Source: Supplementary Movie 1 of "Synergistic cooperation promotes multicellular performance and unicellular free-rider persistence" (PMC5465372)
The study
The authors grew ten populations founded from a unicellular strain of the budding yeast Kluyveromyces lactis (NRL Y-1140) in liquid YPD medium. Every day for 60 days they transferred only the material that settled to the bottom of a tube within 7 min, then studied the unicellular and multicellular types present, how groups of cells form, and how they settle and compete.

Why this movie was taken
It is part of the basic description of the evolved multicellular form, which the authors call 'snowflake' clusters. It shows strain Y9B, an evolved snowflake isolate of K. lactis. The view is a single panel of transmitted-light, greyscale images with no apparent fluorescent marker; several separate clusters, each made of many yeast cells, lie in the field. The file has 120 frames. The frame interval, total duration, medium and temperature during filming are not stated, and the first and last frames show no clock or scale bar.

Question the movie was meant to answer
How do individual snowflake clusters behave over time, in size, shape and number?

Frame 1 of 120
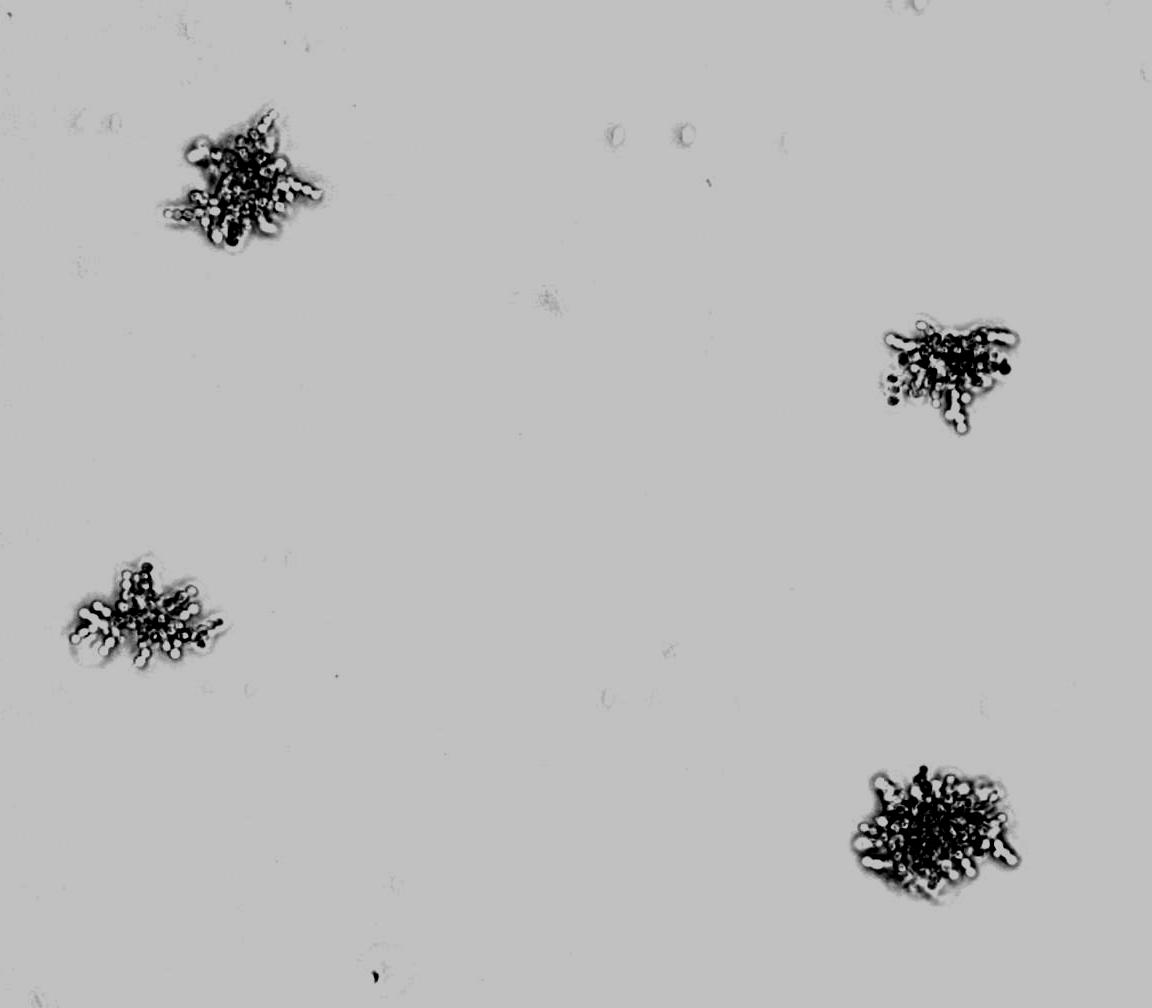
Each of these four clusters is a group of K. lactis cells that probably stayed attached after budding. Normally a yeast mother builds a chitin-rich septum at the bud neck, and daughter-made enzymes, including chitinase, then digest it to free the daughter. In snowflake strains of Saccharomyces cerevisiae, loss of the Ace2 transcription factor blocks that last step, so every division adds a cell to a branching tree. Sequenced K. lactis snowflakes from this selection experiment carry disabling mutations in ACE2 or AIM44, and both occurred in population Y9 (PMC11227552), so a separation defect is likely in Y9B, but one frame cannot show it. The architecture fits: short chains of rounded cells project from the edges like branches, ending in what are probably the youngest cells. Sticky surface contact may add to this, because K. lactis snowflakes are also described as flocculent (PMC13630254). Daily selection for fast settling would favour such groups, because larger ones sink faster.

The movie asks whether a cluster grows by its own cell divisions and whether it yields new clusters, as crowded branches strain and break their junctions. At the start the clusters are well separated, so later gains in size or number can be traced to a parent. They already contain dozens of cells or more and differ in form: one is compact with a dense, multilayered core, while the others are more open, with distinct arms. No growth or breakage can be judged yet.

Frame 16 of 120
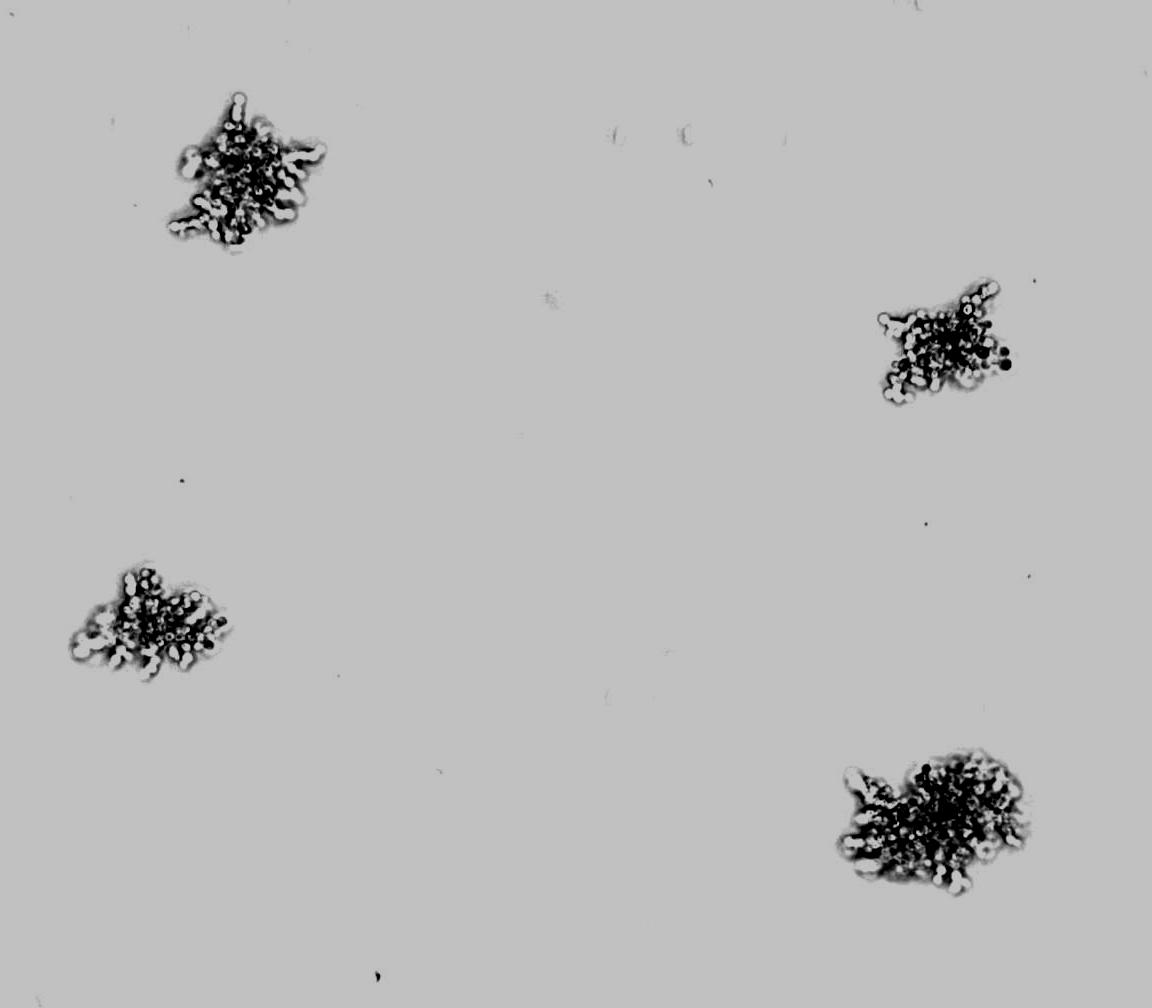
The clusters are probably growing from within: new buds stay attached and push crowded branches apart, so each cluster changes shape without shedding cells. The branches often shift in small jumps of about half a cell width or more between two frames, as if strain builds until they slip. In the largest cluster, the whole body slides sideways and one frame later its left branches spring back and outward while the right side moves the other way; a notch then sets off a left-hand lobe. The right side next rolls, its lower arm passing out of sight as a rounded dome of cells comes up. The two halves have therefore moved against each other, but nothing shows that a junction has broken. Gaps between arms fill in, most clearly in the lower-left cluster, although tilting could account for some of this.

The upper-left cluster's three main arms turn the same way, mostly in one step, as expected if the attached cells pivot together. The upper-right cluster swings one arm up over several frames while its lower arm shortens and blurs, so that arm is probably tilting out of view rather than losing cells. Growth against the surface could cause this; the clusters' different movements make a shared current less likely. All four remain separate and none has produced a propagule.

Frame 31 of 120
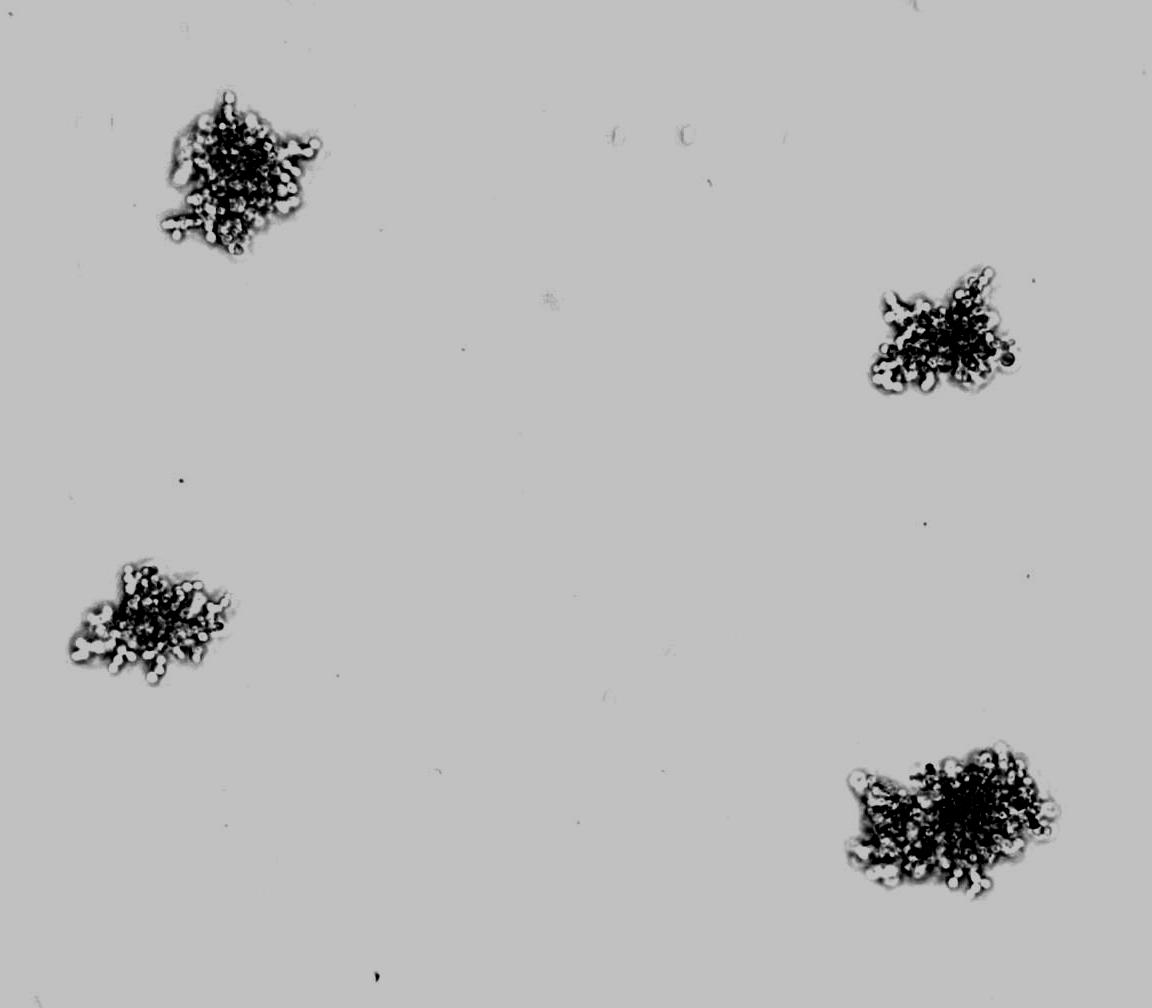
The clusters keep thickening without dividing, which fits buds staying attached and filling space between older branches. In the upper-left cluster, rounded cells fill the left flank while its three long arms persist; its lower-left arm now carries a side cell near the tip, probably a retained bud. The upper-right cluster also becomes denser, and its lower-left branch group shifts outward in one early step while the rest of the cluster moves less. The lower-left cluster barely widens, but its outline gains about 18%, close to the 14 to 26% of its neighbours, because gaps between its arms fill and its core darkens. Darker centres suggest more overlapping layers, so outline alone may underestimate growth, but focus or tilt could contribute.

The largest cluster expands mainly on its right side. This outward creep is punctuated by a quicker change midway, when the rounded lobe moves outward over a few frames, becomes more angular and shows cells along its upper edge. Crowded branches may have slipped or pivoted to relieve pressure, or the lobe tilted; a broken internal junction is possible but not visible. The left lobe stays joined across a broad base, so the notch has not become a fission. There are still four clusters and no propagules.

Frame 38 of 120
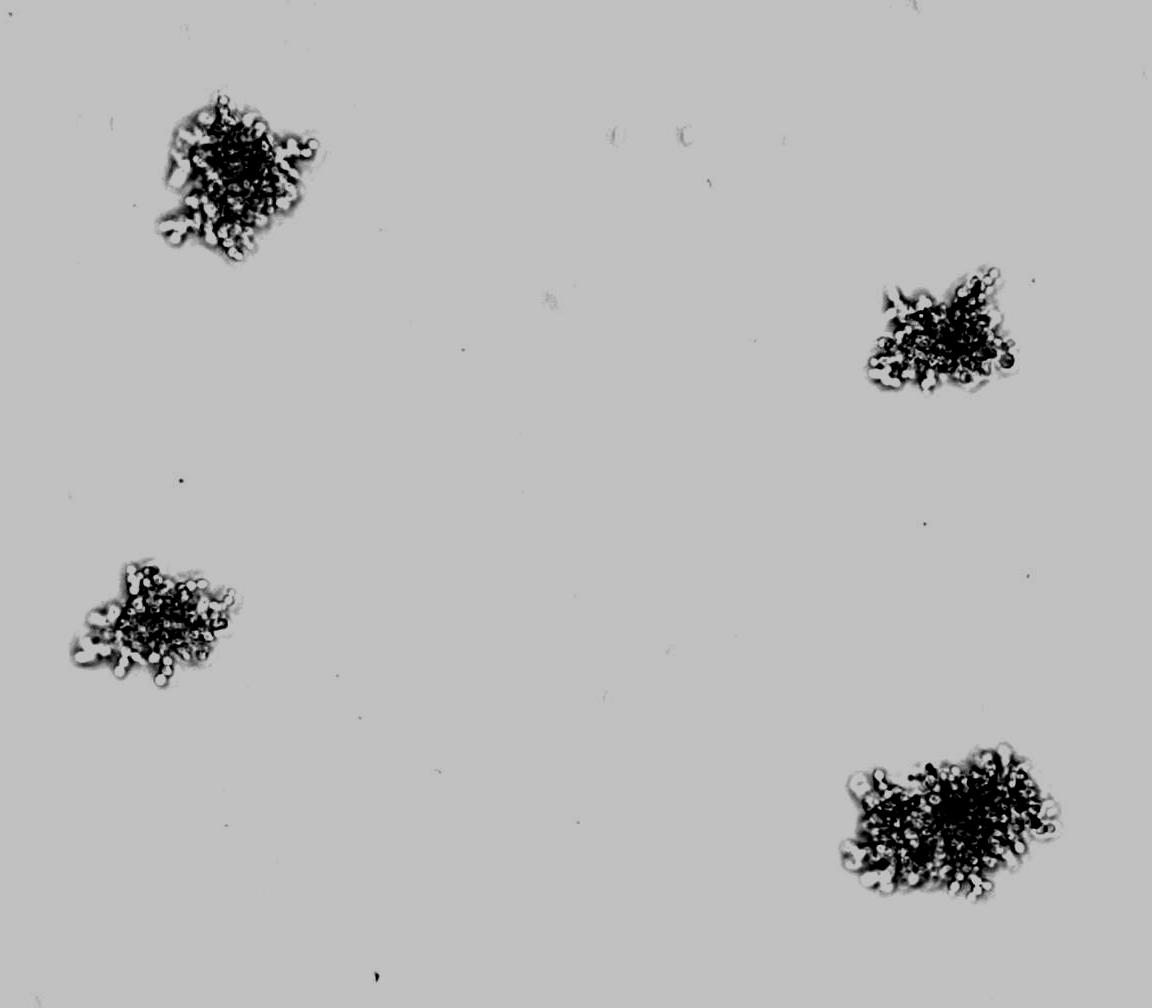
The largest cluster is probably still growing by retained budding, now chiefly in its left lobe, where the previous interval's expansion was mainly on the right. Rounded cells come up beside the lobe's upper tip and its lower-left edge moves outward, while the right edge hardly advances. Cells also crowd into the notch and the dense core extends toward it, so the two lobes look more continuous. This weakens the idea that the notch was an early split. It may simply have been a gap between branches that growth or tilting is now covering.

In the smaller clusters, gains are slight. The upper-left cluster's lower-left arm thickens at its tip, consistent with buds staying attached. The lower-left cluster does not gain outline, but it slides sideways as a whole by about a third of a cell width in one step, as if its grip on the surface slipped, and its inner cells look rearranged afterward. The upper-right cluster's upper-left arm narrows without releasing a visible cell, so tilt is more likely than loss. All four clusters remain whole, so growth is still outpacing any fragmentation.

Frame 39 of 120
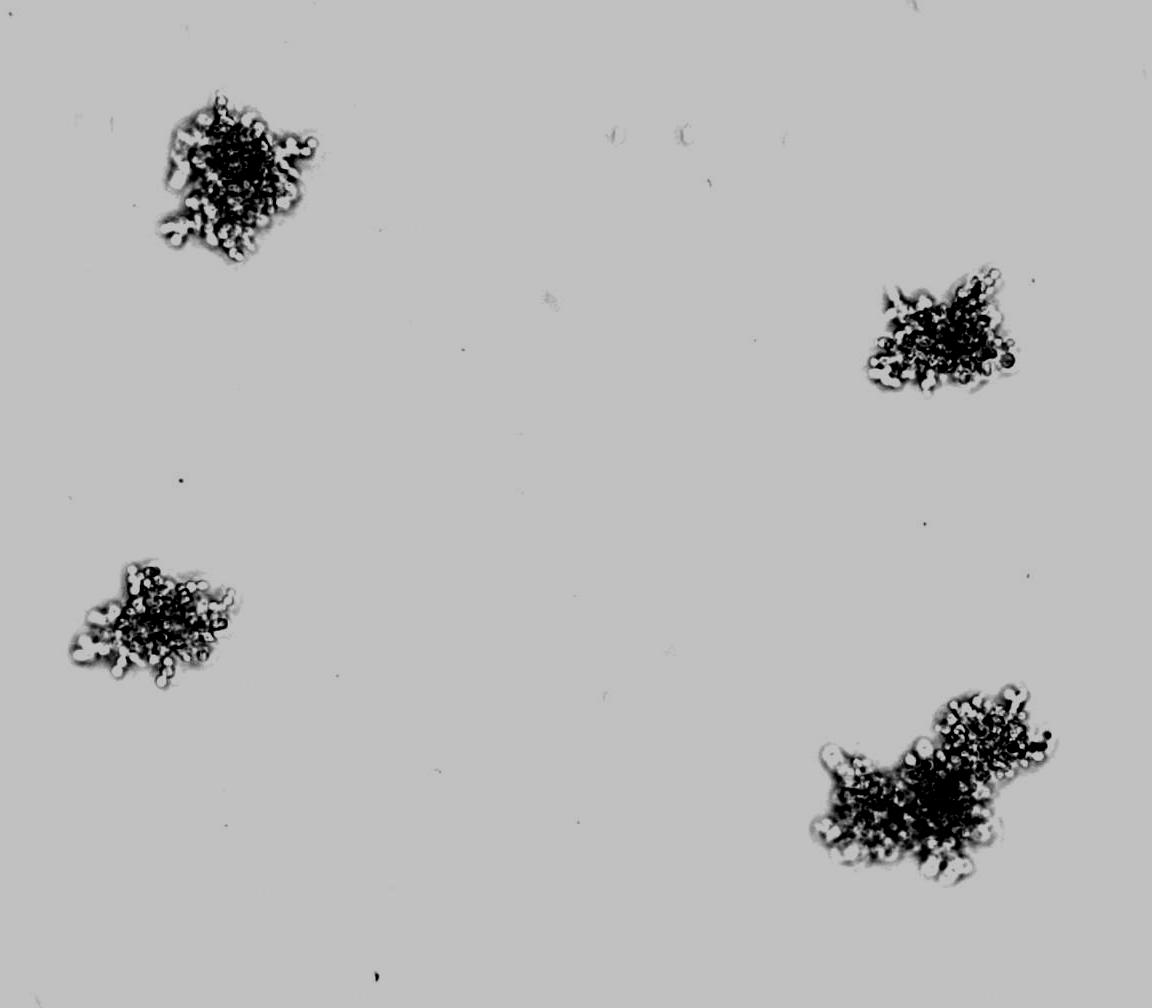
The largest cluster has probably fractured. Between two consecutive frames a rounded group of cells on its right side swings up and outward, leaving a waist where it still touches the parent, while the main mass shifts left and up by more than two cell widths. Budding cannot move that many cells in one frame, and the other three clusters barely move, so a current or stage shift is unlikely. More likely, retained daughters had been pressing on crowded branches until a mother-daughter junction deep inside gave way, releasing stored strain and pushing the two parts apart.

The displaced lobe is itself a many-celled, branched group, as expected of a snowflake propagule, and the parent keeps the dense core. The larger outline reflects rearrangement of overlapping cells, not a burst of growth. The parts still touch, so a branch pivoting on an intact junction remains possible. The break lies on the opposite side from the left notch, which therefore did not predict it.

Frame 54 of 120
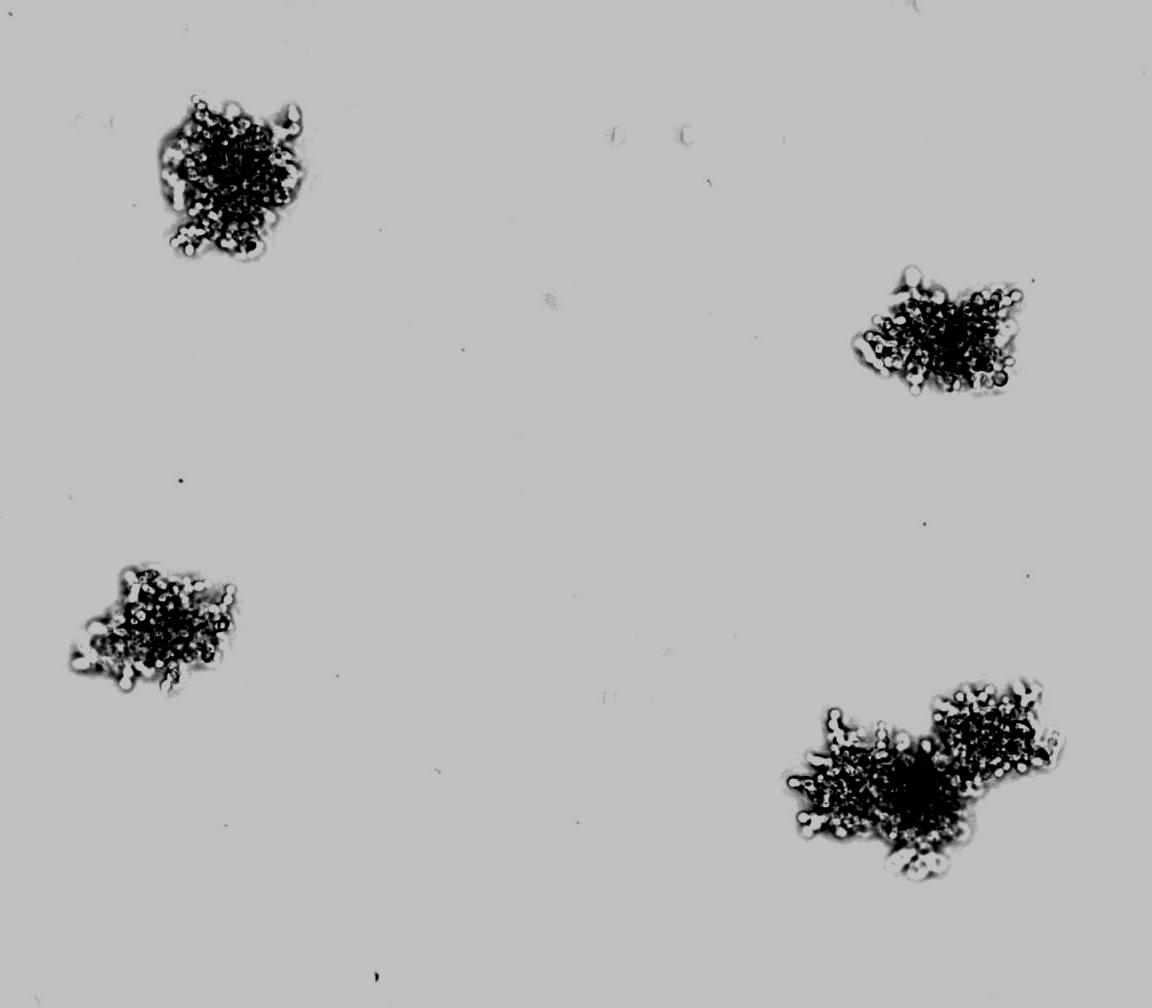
The largest cluster is probably loosening on both sides of its core, although its displaced right lobe has not detached. Partway through the interval the left lobe rises in a single step: its upper-left arm becomes a distinct chain and its cells come into sharper focus, while the core moves much less and the right lobe stays still. Smaller upward moves follow. The left lobe is therefore turning clockwise on the core, so the parent no longer moves as one rigid mass; a failed junction could allow this, as could pivoting on an intact one. The right lobe broadens and its edge stays crowded with rounded cells, as expected if it keeps budding. It still touches the core at the waist, so surviving mother-daughter junctions, sticky cell surfaces or simple contact in still medium could be holding it there.

The smaller clusters also move in jumps. The upper-left cluster turns counterclockwise mainly in one step as its core darkens. The upper-right cluster turns clockwise in one step and creeps further, then recoils partly in another, ending more spread to the left. The lower-left cluster's left flank drops about half a cell width near the end while its right flank stays almost in place. These jumps fall in different frames and directions, which favours local build-up and release of strain over a shared current. No separate propagule has appeared, so fracture and full release appear to be distinct steps.

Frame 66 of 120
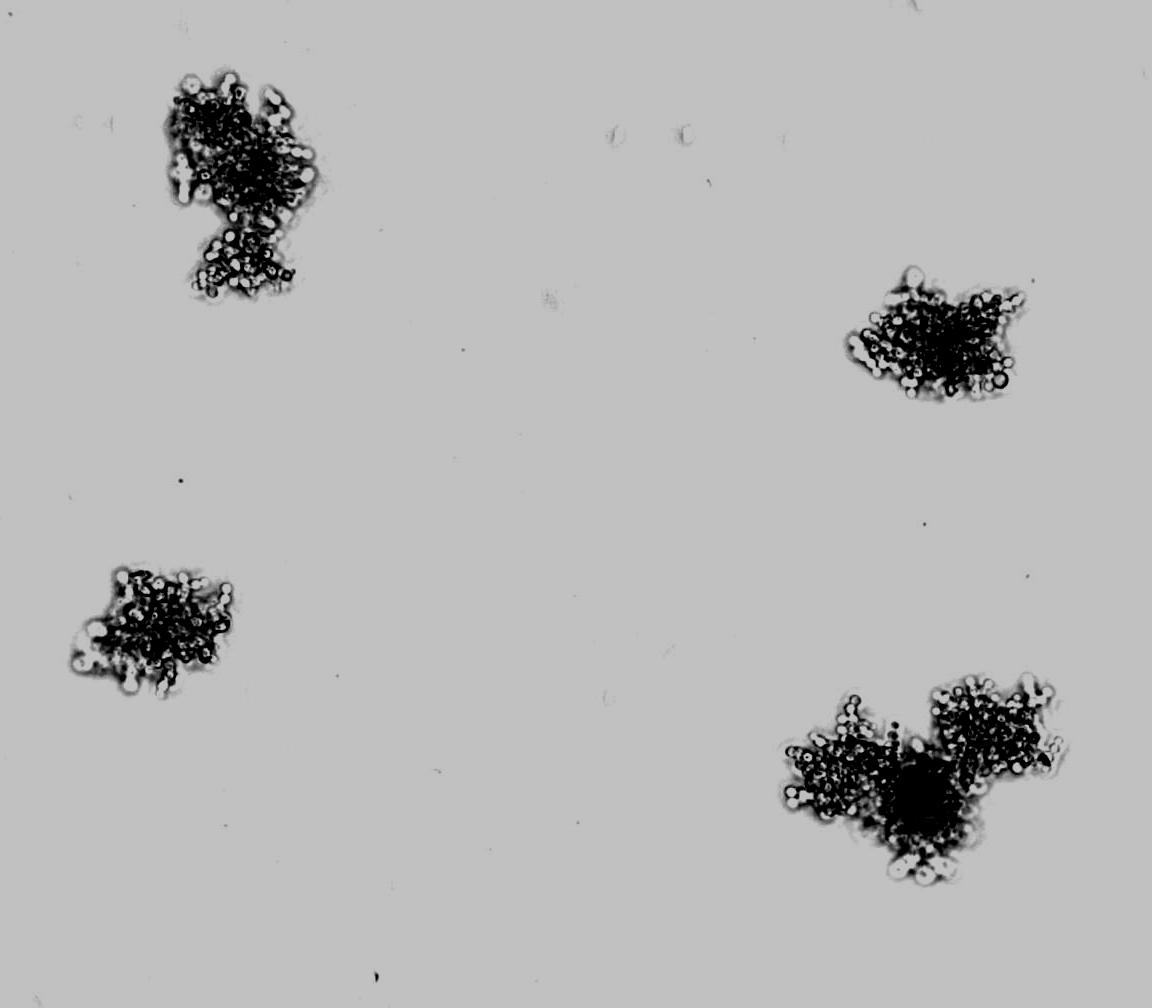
The upper-left cluster has probably now fractured too, apparently in two steps in consecutive frames. After little change in the first third of the interval, a many-celled group slides out from its lower side. In the next frame the group moves farther out on a narrow waist, while the upper-left part shifts away from the right side and opens a cleft at the top. Movement then slows, and the lower group mainly turns and spreads. Budding is too slow to add this many cells so abruptly, so already-present, overlapping branches were probably released as crowded mother-daughter junctions failed. The first break may have shifted load onto neighbouring junctions, causing the second, though pivoting without breakage remains possible.

In the largest cluster, the left lobe turns clockwise again in one early step while the core and right lobe hold still, and its waist with the core becomes clearer. The left notch may therefore mark a weak link after all. The other two clusters shift by less than half a cell width, in separate frames: the lower-left cluster's left flank drops, and later the upper-right cluster slides toward its left side as a whole. Neither opens a gap, and the different timings suggest local rather than shared forces. All lobes still touch their parents, so no propagule is free.

